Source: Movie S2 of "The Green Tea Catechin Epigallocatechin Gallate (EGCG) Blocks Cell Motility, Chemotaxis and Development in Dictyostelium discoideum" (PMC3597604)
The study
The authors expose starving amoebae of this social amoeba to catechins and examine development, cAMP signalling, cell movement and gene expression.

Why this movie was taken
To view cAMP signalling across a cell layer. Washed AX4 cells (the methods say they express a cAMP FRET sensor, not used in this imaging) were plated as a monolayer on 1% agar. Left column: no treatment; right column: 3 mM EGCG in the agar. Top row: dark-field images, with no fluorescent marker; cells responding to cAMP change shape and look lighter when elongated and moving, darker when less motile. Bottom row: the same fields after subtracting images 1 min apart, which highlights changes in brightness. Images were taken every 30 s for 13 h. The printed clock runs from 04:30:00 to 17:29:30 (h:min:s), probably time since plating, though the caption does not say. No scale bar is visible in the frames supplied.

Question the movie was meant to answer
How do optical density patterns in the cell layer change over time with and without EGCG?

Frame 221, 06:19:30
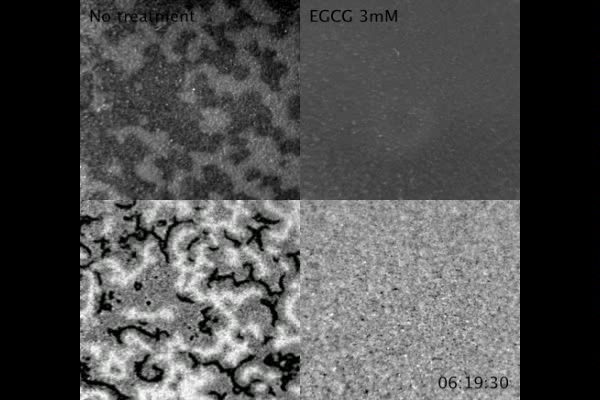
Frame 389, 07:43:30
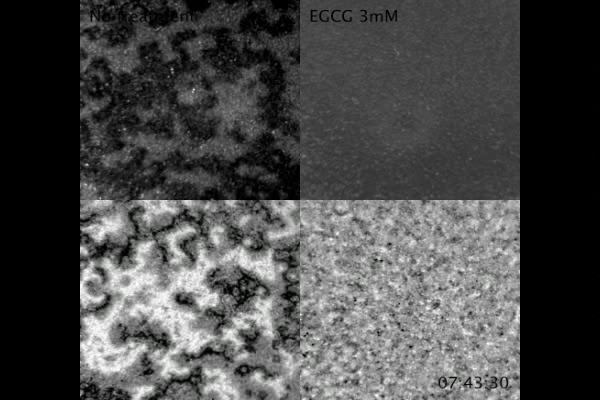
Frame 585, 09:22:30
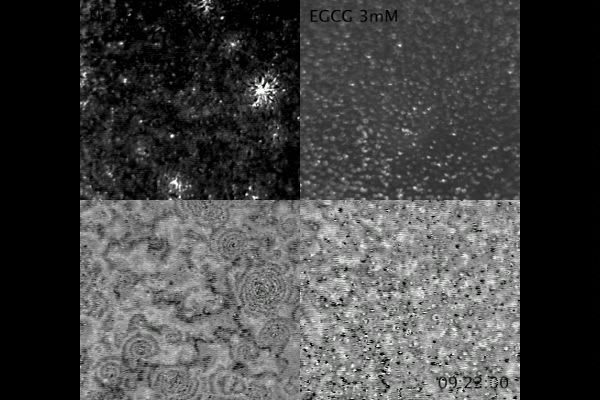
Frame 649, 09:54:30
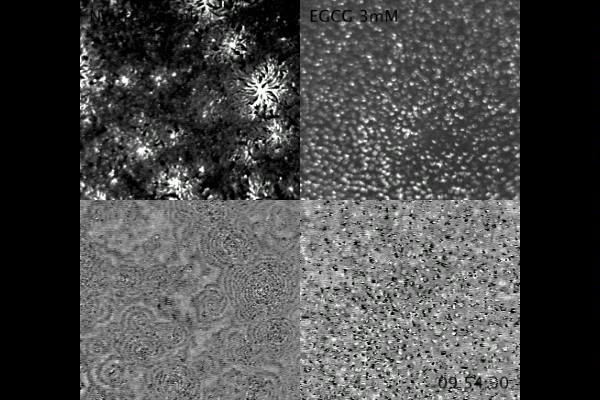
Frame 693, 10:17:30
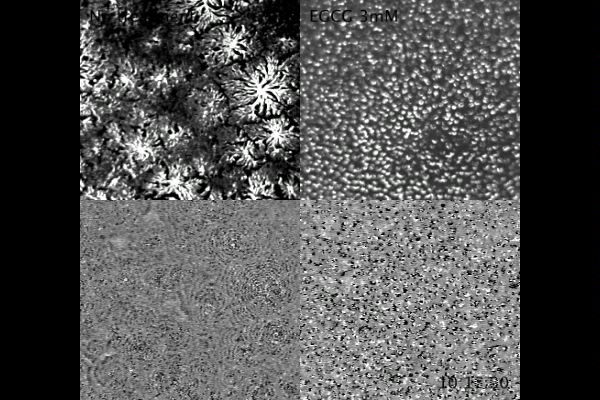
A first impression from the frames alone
EGCG cells pulse rhythmically in small out-of-phase patches that never join into a shared front. Seen: from about 06:30 the EGCG speckle coarsens and patches brighten and dim about every 6.5 to 7 min, roughly half as wide as control patches, with neighbours out of phase. No arcs, hooks or rings appear at any sampled time. Known: relay needs secretion, sensing and clearance, and the balance between them sets how far an excitation travels. Inference: the local oscillator survives while spatial coupling fails, for example through altered extracellular cAMP reach, low receptor or cyclase gain, or poor chemotactic response. This separates rhythm from range, which is more specific than blocked signalling.

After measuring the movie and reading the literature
Green tea compound shrinks amoeba signal waves
With the green tea compound EGCG, a layer of starving amoebae still pulses about every seven minutes, but in small patches out of step with each other, and at 207 of 265 later clump sites the pulse starts in the middle; the paper already reports short-range circular waves from many centres.

First the tests that could not be run or went against the claim. Nothing here identifies which signalling step EGCG limits: no added cAMP, enzyme, mixed cells, cell-free agar or wide-field sensor images exist in these files. The range limit is a bound: injected control waves below about 30% of patch amplitude would be missed. There is one EGCG field and one control field.

Starving Dictyostelium normally relay cAMP in bands that sweep the cell layer. The first reader proposed that EGCG leaves the clock running while spatial coupling fails, with no fronts.

The clock is real: a 6.67 min peak in dark-field and subtraction panels in five of five windows between frames 240 and 660, against 7.5-10 min in control. The patches are real: in-phase correlation halves at 3.4-4.4 pixels, against 7.1-8.2 in control and 2.5 in filtered noise. Sites beyond about one aggregate spacing are no better locked than distant ones.

The absence of fronts is not upheld. Small rings are visible in enlarged frames. In frames 420-540 the centre pulses before its surroundings at 207 of 265 later-mound sites, against 106 of 265 random sites, with a mean lag of 26 degrees at 5 pixels. Control centres lag likewise. But 58 of 265 sites do not, and these sites are already slightly bright by frame 240, so I do not claim that the phase predicts mounds.

The cAMP sensor movie under EGCG oscillates at about 5 min, so the rhythm is in cAMP and not only in shape. Its mounds are centre-first in 21 of 21 mound-hours at first, then 3 of 8. Apparent locking between mounds is unchanged by time shifts of 5-20 min, so coupling is not shown. The untreated sensor movie also oscillates. Movie S1 shows no rhythm in either panel and is uninformative.

The source paper states the result: 6-10 min waves, concentric, short-range, many centres, reduced amplitude, giving small territories. Figs 4B and 5C plot the rhythm; Figs 2 and 7 show small aggregates and poor motility. Coherence length and phase maps are not plotted. Cells with non-phosphorylatable CAR1 are the nearest outside case: about a 5-min rhythm, no long-range waves, many small territories (PMC3795335).

Conclusion: rhythm with short range is seen, local propagation is present on average, and the cause is untested. What is left as new is quantification, so interest is low.

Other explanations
1. Longer-range cAMP waves persist but the shape readout is too weak to show them. For: Fig 7 shows EGCG cells slower (4.12 against 10.61 um/min) and rounder; my injection test cannot see waves below about 30% of patch amplitude. Against: a dominant long-range component would have been seen (control in-phase correlation 0.26 at 12 px, EGCG -0.005); the sensor movie shows mounds in different phases. About 0.15.
2. Isolated stationary oscillators, no propagation (the first reader's strong form). For: no locking beyond one spacing in S2, and no demonstrated coupling in S4: locking between mounds is 0.69 unshifted and 0.68-0.70 when one trace is shifted 5-20 min, so it reflects shared frequency. Against: 207 of 265 centre-first sites, and fewer defects than random fields. About 0.08.
3. Display, camera or compression artefact. Against: control differs in the same file, no duplicate frames, noise is shorter-range, sensor rhythm. Interlacing starts only near frame 500. About 0.02.

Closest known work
PMC3597604 (source, opened): same movie, same conclusion; lacks the spatial statistics.
PMC3795335 (opened), nearest outside: cells with non-phosphorylatable CAR1 keep about a 5-min dark-field rhythm but lose long-range waves, form many small territories and do not stream. Same: rhythm kept, range lost. Differs: genetic, earlier onset, excess cAMP.
PMC4164351 (opened): stlA-null, delayed, small territories, poor chemotaxis, less cAMP; no wave passage found by my search terms.
PMC3341216 (opened): caffeine gives small aggregates and inhibits spirals; phosphodiesterase-pathway mutants clump without streams.
PMC5396852, PMC6408547 (seen in searches, not opened).
Left as new: only numbers for patch size and centre-first phase.

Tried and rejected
First subtraction-panel lag test was null, from mound coordinates placed in a crop with a different row origin; realigned (0.96 at zero offset) it agreed with dark field.
S4 coupling: 0.70 against 0.49 in mismatched hours looked like coupling, but shifting by 5-20 min leaves it unchanged; rejected.
S4 random sites are not a neutral baseline: only 14-27 of 60 lag in the first three hours, probably because nearby strong mounds dominate their surroundings; so the S4 lag is supporting only.
S2 lag at 9 px in early windows is not distinguishable from zero.
Seven closest site pairs (3-5 px) lock at 0.68 in frames 300-420 but 0.44 in 420-540, too few to use.
Defect persistence in EGCG exceeds random fields but fades to 0.15 by 12 min: no long-lived rotors.
Phase-gradient speed was not used; filtered noise also gives a value (3.3 against 5.0 px/min).
S1 failed twice. A check crashed and was redone.

